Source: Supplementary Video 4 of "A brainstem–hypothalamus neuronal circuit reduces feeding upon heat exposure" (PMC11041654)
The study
The authors ask whether tanycytes, cells along the wall of the brain's third ventricle that send a basal process into the hypothalamus, respond to neuronal input, and whether they take part in the link between heat exposure and feeding in mice.

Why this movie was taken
It is the baseline recording, in plain artificial cerebrospinal fluid (ACSF), before AMPA and the AMPA-receptor blocker NBQX are superfused; those conditions are in separate movies. It shows an acute coronal hypothalamic slice (250-300 µm) from a Rax-CreERT2::PC-G5-tdTomato mouse, in which tanycytes express the calcium sensor GCaMP5g (brighter when calcium rises). It is a single panel and a single confocal plane (20x objective, 512 x 512 pixels), apparently in a false-colour intensity scale running from black and blue through purple to red and orange. The paper gives about 600 ms between frames and playback at 50 fps. The frames carry no clock, scale bar or labels, so the ventricle and individual cells are not marked.

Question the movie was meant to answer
What does the calcium signal in tanycytes do over time in ACSF without added drugs, and where?

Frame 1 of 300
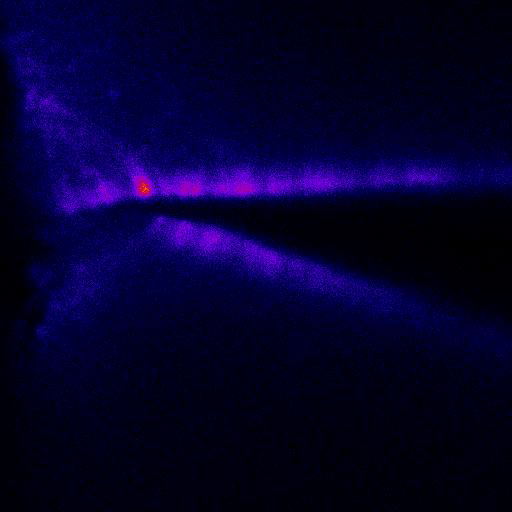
Tanycytes line the lower third ventricle here: two GCaMP5g-positive walls flank a wedge of unlabelled space that is almost certainly the ventricle lumen, narrowing toward its floor. Beyond the narrow end, fainter signal spreads toward the tissue edge, probably the basal processes of floor tanycytes crossing the median eminence. From other work, tanycytes are radial-glia-like cells whose bodies contact cerebrospinal fluid while a long process reaches hypothalamic neurons or portal capillaries, so they can pass signals between fluid, blood and neurons. Their calcium can rise through store release or through entry via receptors and channels, and gap junctions may share it between neighbours. The study asks whether glutamatergic input drives such rises; this drug-free recording shows what the cells do without added AMPA.

At the start, resting calcium signal is uneven along the lining. One cell body or tight cluster beside the narrow end of the lumen is by far the brightest, a few patches along the same wall are moderately bright, and the opposite wall is dimmer. The bright spot may be a cell caught in a spontaneous calcium rise, but stronger sensor expression, better focus or a damaged, calcium-loaded cell would look the same in a single frame. The parenchyma is nearly dark, consistent with Rax-driven expression confined mainly to tanycytes.

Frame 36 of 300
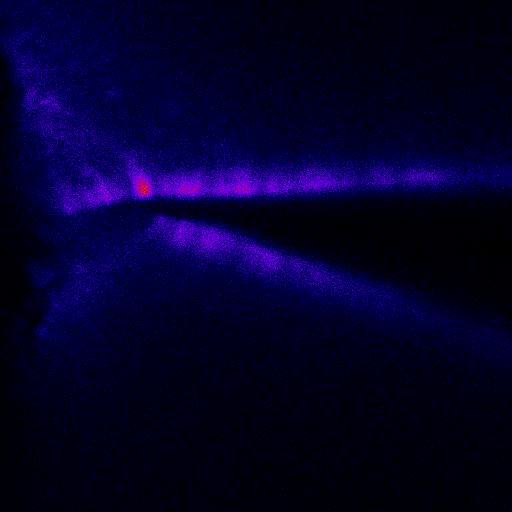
The tanycytes stay at a steady resting calcium level over roughly 20 seconds (at the stated 600 ms per frame). No cell along either wall flashes, and no wave passes between neighbours. The same patches remain the brightest, which suggests that most of the unevenness reflects stable differences in sensor expression, focus or resting calcium rather than cells caught mid-transient.

The bright cell beside the narrow end of the lumen stays well above its neighbours, dimming only slightly. This weakens the idea of a brief spontaneous rise, although a slow decay from an earlier one remains possible; the other patches also fade a little, so bleaching or slight focus drift could explain it too. A short, tapering extension runs from this cell into the tissue, probably the start of its basal process, and carries no visible travelling calcium signal. Whatever glutamate the slice's neurons release without added drugs evokes no obvious tanycyte response here.

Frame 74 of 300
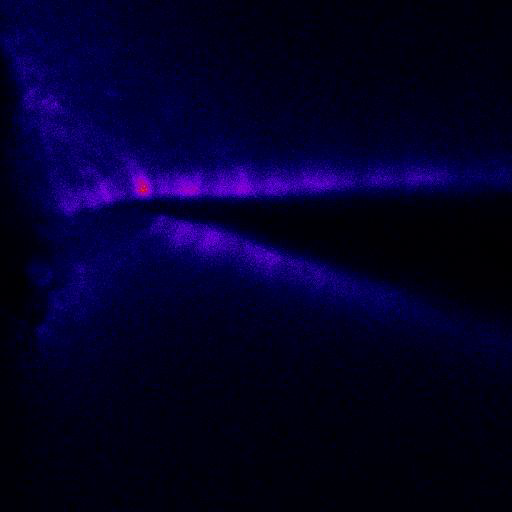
The tanycytes remain largely at rest for another 23 seconds or so, with no calcium transient in any cell body along either wall, no spread between neighbours and no signal moving along the fainter processes toward the tissue edge. One small, faint spot beside the tissue edge brightens for about a second near 36 seconds; it is too weak to call a calcium event with confidence.

The bright cell beside the narrow end of the lumen keeps fading, to about 16% below its starting level by 44 seconds. Patches on both walls lose much the same share, roughly 13-16%, and the dim parenchyma loses even more. A loss shared this widely fits bleaching better than one cell recovering from a transient, and leaves a lasting cause for this cell's brightness: strong sensor expression, good focus or chronically raised calcium, which GCaMP intensity alone cannot separate. Its neighbours stay dimmer, so if gap junctions couple these cells, as reported for tanycytes in other work (PMC6275304), they are not carrying a visible calcium rise outward from it.

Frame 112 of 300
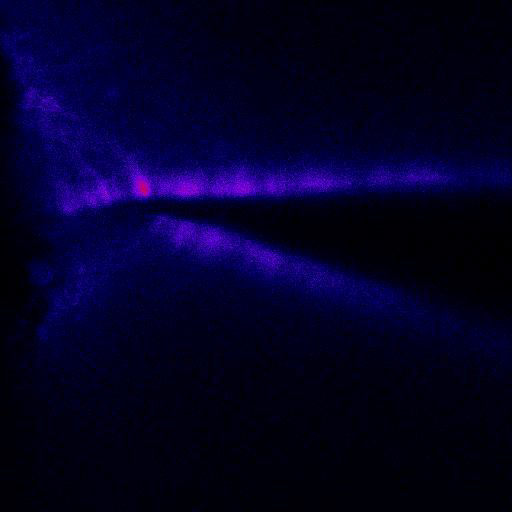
The tanycytes stay quiet to about 67 seconds into the recording. No cell body on either wall shows a calcium rise, and neither the bright cell's short basal process nor the fainter processes toward the tissue edge carry a travelling signal. The bright cell loses about another 5% and patches on both walls about 4-6%, a small but real loss that now comes more slowly than at the start. A slowing decline shared by all the labelled cells and the background looks like bleaching, though a small common fall in calcium cannot be excluded.

With no cell departing from this shared decline, calcium leaking into the cytosol is probably balanced by pumps returning it to stores or out of the cell. It does not show that the slice's neurons are silent: they may release glutamate that is cleared before reaching tanycytes, or that causes rises too small or too brief to see here. The quiet baseline would make a large, sustained response to added AMPA easy to recognise.

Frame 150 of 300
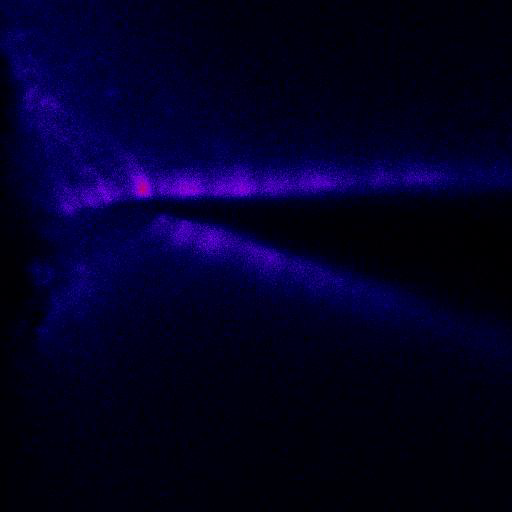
The tanycyte cell bodies stay at rest to about 90 seconds, halfway through the recording, but the zone of basal processes does not stay wholly quiet. Among the faint processes near the tissue edge, on the side of the dimmer wall, a small spot brightens by about half for roughly a second near 69 seconds and is then gone; a weaker flicker appears close by about ten seconds later. A brief calcium rise confined to part of a process would look like this, but in such dim tissue one strong frame is thin evidence, and nothing spreads from it. Neither wall shows a transient or a wave between neighbours.

The bright cell beside the narrow end of the lumen loses about another 4%, with matching losses in other patches on both walls, so the slow fade is still shared rather than particular to this cell. It also keeps its outline and its short process without visible swelling or blebbing, which argues weakly against acute injury. A stable difference in sensor level, focus or resting calcium remains the likelier explanation, and the tdTomato signal, not shown here, could help to judge expression.

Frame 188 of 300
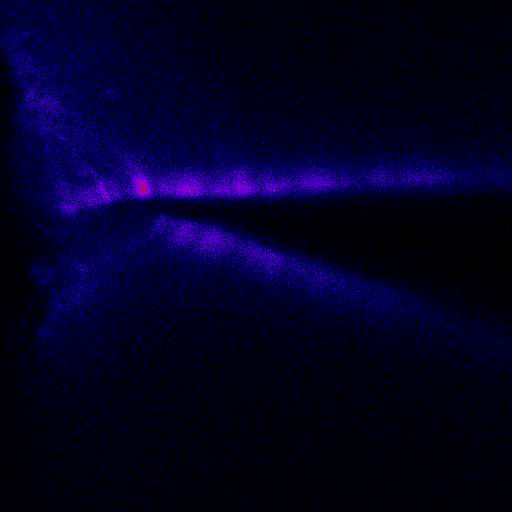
The tanycyte cell bodies remain at rest to about 113 seconds, while small, brief rises appear among the basal processes. In the faint process zone beyond the narrow end of the lumen, on the dimmer wall's side, a spot brightens by about half near 90 seconds, and at about 111 seconds almost the same place brightens by some 60% with a short tail running alongside. Each lasts about a second. A fixed speck just outside the tissue edge also flares near 94 seconds; whether it belongs to a tanycyte cannot be told. Near-repetition in one place and a tail like a process favour local calcium rises in tanycyte processes, perhaps from store release or channel opening, over noise or passing debris, but at one or two frames each the reading is tentative. None spreads to the cell bodies.

The bright cell beside the narrow end of the lumen loses about another 4%, as do patches on the opposite wall, so the slow shared fade continues and still fits bleaching. A cell that follows its neighbours this closely is probably not recovering from an earlier calcium transient. Its level could reflect raised resting calcium, if entry and extrusion are balanced at a higher set point, or simply more sensor or better focus.

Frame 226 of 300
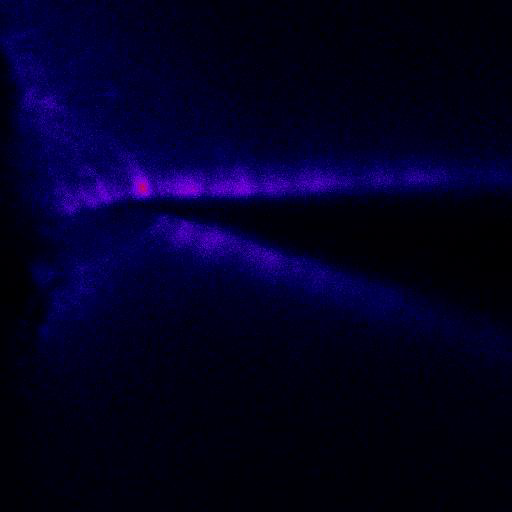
The tanycytes are quiet again to about 135 seconds. No cell body on either wall shows a clear rise, nothing travels between neighbours or along the basal processes, and the brief flashes in the process zone do not recur in this interval. The bright cell beside the narrow end of the lumen now nearly holds its level, losing about 1% while other patches lose 1-3%, as the shared fade flattens out. It keeps its shape and short process.

In other work, astrocyte calcium transients are far more frequent in fine processes than in the cell body (PMC8216559). So far these tanycytes fit a similar division, with the only brief rises lying among the processes and none on the scale of a whole cell body for over two minutes. Smaller ones could still go unseen: a cell-body rise of about a tenth lasting under two seconds would be lost in the frame noise, GCaMP5g has a fairly low calcium affinity, and thin processes are faint here and may leave the single focal plane. The quiet is therefore best read as an absence of large rises, not of all calcium signalling.

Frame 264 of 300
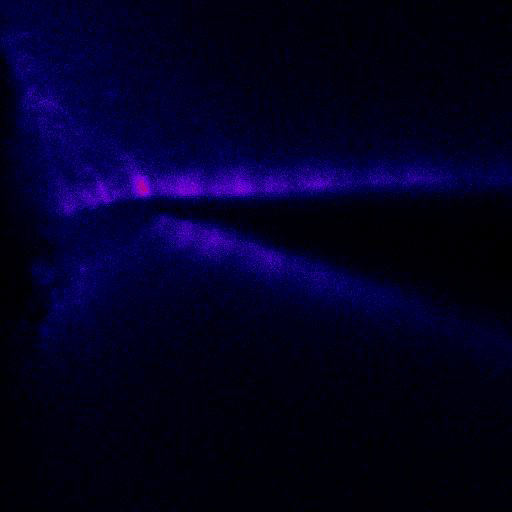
Two neighbouring patches of the tanycyte lining brighten briefly within a few seconds of each other, the first clear rises on the scale of a cell body. At about 138 seconds a spot in the same wall as the bright cell, just beside it and away from the floor, jumps by up to a third and stays up for about two seconds before falling back. At about 143 seconds the bright cell itself rises by some 13% across its body and returns to its previous level in about two seconds. Brief spontaneous calcium rises, from store release or channel opening, would explain both. Debris or a momentary focus change is less likely, because the rest of the wall does not change with them and neither spot drifts away along the lumen, but it is not excluded.

The cells may be coupled, yet the patch on the far side of the first spot does not respond, and a lag of five seconds with quiet between does not show a wave passing from one to the other; coincidence would look the same. No rise follows along the bright cell's basal process. In the process zone nearer the tissue edge, a faint spot also flickers for a moment near 143 seconds, close to where earlier flashes occurred. By about 158 seconds the lining is back at its slowly fading baseline.

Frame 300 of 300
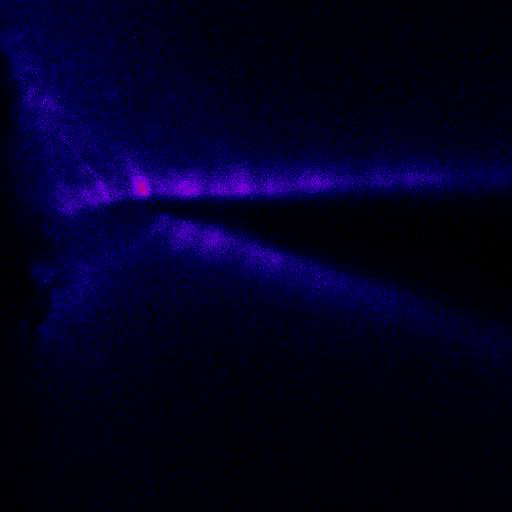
The tanycyte cell bodies end the recording at rest, about 179 seconds in, but a process lights up on the way. At about 167 seconds a narrow, oblique streak brightens by about half in the faint band that runs from the dimmer wall's narrow end toward the tissue edge. It follows the course of the processes there, appears along its whole visible length within one frame and is almost gone in the next, so no direction of travel can be read. A calcium rise confined to a stretch of basal process is the best explanation. The fixed speck just outside the tissue edge flares again at about 172 seconds, 78 seconds after its first flash and in the same place; this is unlikely to be passing debris, though its cell of origin is unknown.

Over three minutes the same cells stay brightest, so differences between tanycytes here are mostly lasting ones, whether in sensor level, focus or resting calcium. Without added drugs, neither intrinsic store release nor any glutamate from the slice's neurons drives a large, sustained rise; what occurs is sparse, local and brief. This leaves open whether these cells can respond: slicing cuts many inputs, and only the AMPA and NBQX recordings can test for functional AMPA receptors and whether they act directly on tanycytes or through neighbouring cells.

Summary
Tanycytes line the lower third ventricle, with cell bodies facing cerebrospinal fluid and basal processes running into the hypothalamus or median eminence. In other work, their calcium rises through store release or membrane entry, and gap junctions link neighbours (PMC6275304). Here they mostly rest. From the start to about 179 seconds, GCaMP5g marks the same patches along both walls, and no large, sustained rise or wave between cells occurs.

The rest is broken by a few brief, local rises. Small spots among the processes near the tissue edge brighten for about a second near 69, 90 and 111 seconds. A spot in the lining next to the brightest cell rises by up to a third at about 138 seconds, and the brightest cell by some 13% at about 143 seconds, each for about two seconds. A streak along the processes lights up at about 167 seconds.

Under these events the signal fades smoothly: the brightest cell ends about 31% below its start and other wall patches about 25-35%, with most of the loss in the first half. The dim parenchyma fades at least as much, which fits bleaching better than each cell lowering its calcium. Slight sideways drift is present, but no sudden change of focus.

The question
In plain ACSF, tanycyte calcium shows no large, sustained rise on either wall. Brief rises occur in two places: the lining beside the narrow end of the lumen, and the process zone between there and the tissue edge. Signal is strongest in the lining nearest the narrow end, particularly in one cell, and that pattern persists throughout. The movie answers partly. It supports a mostly quiet baseline with sparse, local activity, but cell-body rises of about a tenth lasting under two seconds could be missed, as could out-of-plane ones, and the dim far end of one wall could hide larger ones. Brightness also mixes calcium with sensor level and focus. It cannot show whether tanycytes respond to AMPA.

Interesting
First, brief rises appear without added drugs. Near-repetition at one spot among the processes, the process-like streak and the absence of such flashes over the lumen favour local calcium signals over debris (moderate confidence). Another baseline recording in this study also shows flashes of one to three frames in single cell bodies. Faster imaging with tdTomato as a calcium-insensitive reference, repeated with action potentials or store release blocked, would test their nature and source. A separate speck just outside the tissue edge flares twice, 78 seconds apart; its identity is unknown.

Second, one tanycyte near the narrow end stays much brighter than its neighbours, and signal fades along both walls away from it. Higher resting calcium, more sensor, better focus, tanycyte subtypes or tilt of the slice could each contribute (low confidence in a calcium cause). Rax-CreERT2 reporter induction did not differ significantly between tanycyte zones in other work (PMC3974648), though that does not rule out unevenness in this slice. GCaMP-to-tdTomato ratios in a z-stack with subtype markers would test this.

Third, a faint ring-like profile lies near the tissue edge beyond the floor, clearest around frames 74 to 160. It might be tanycyte endfeet around a portal capillary, but chance overlap or cut tissue is possible (very low confidence). Staining vessels in the same slice, with z-stacks, would show whether processes surround one.

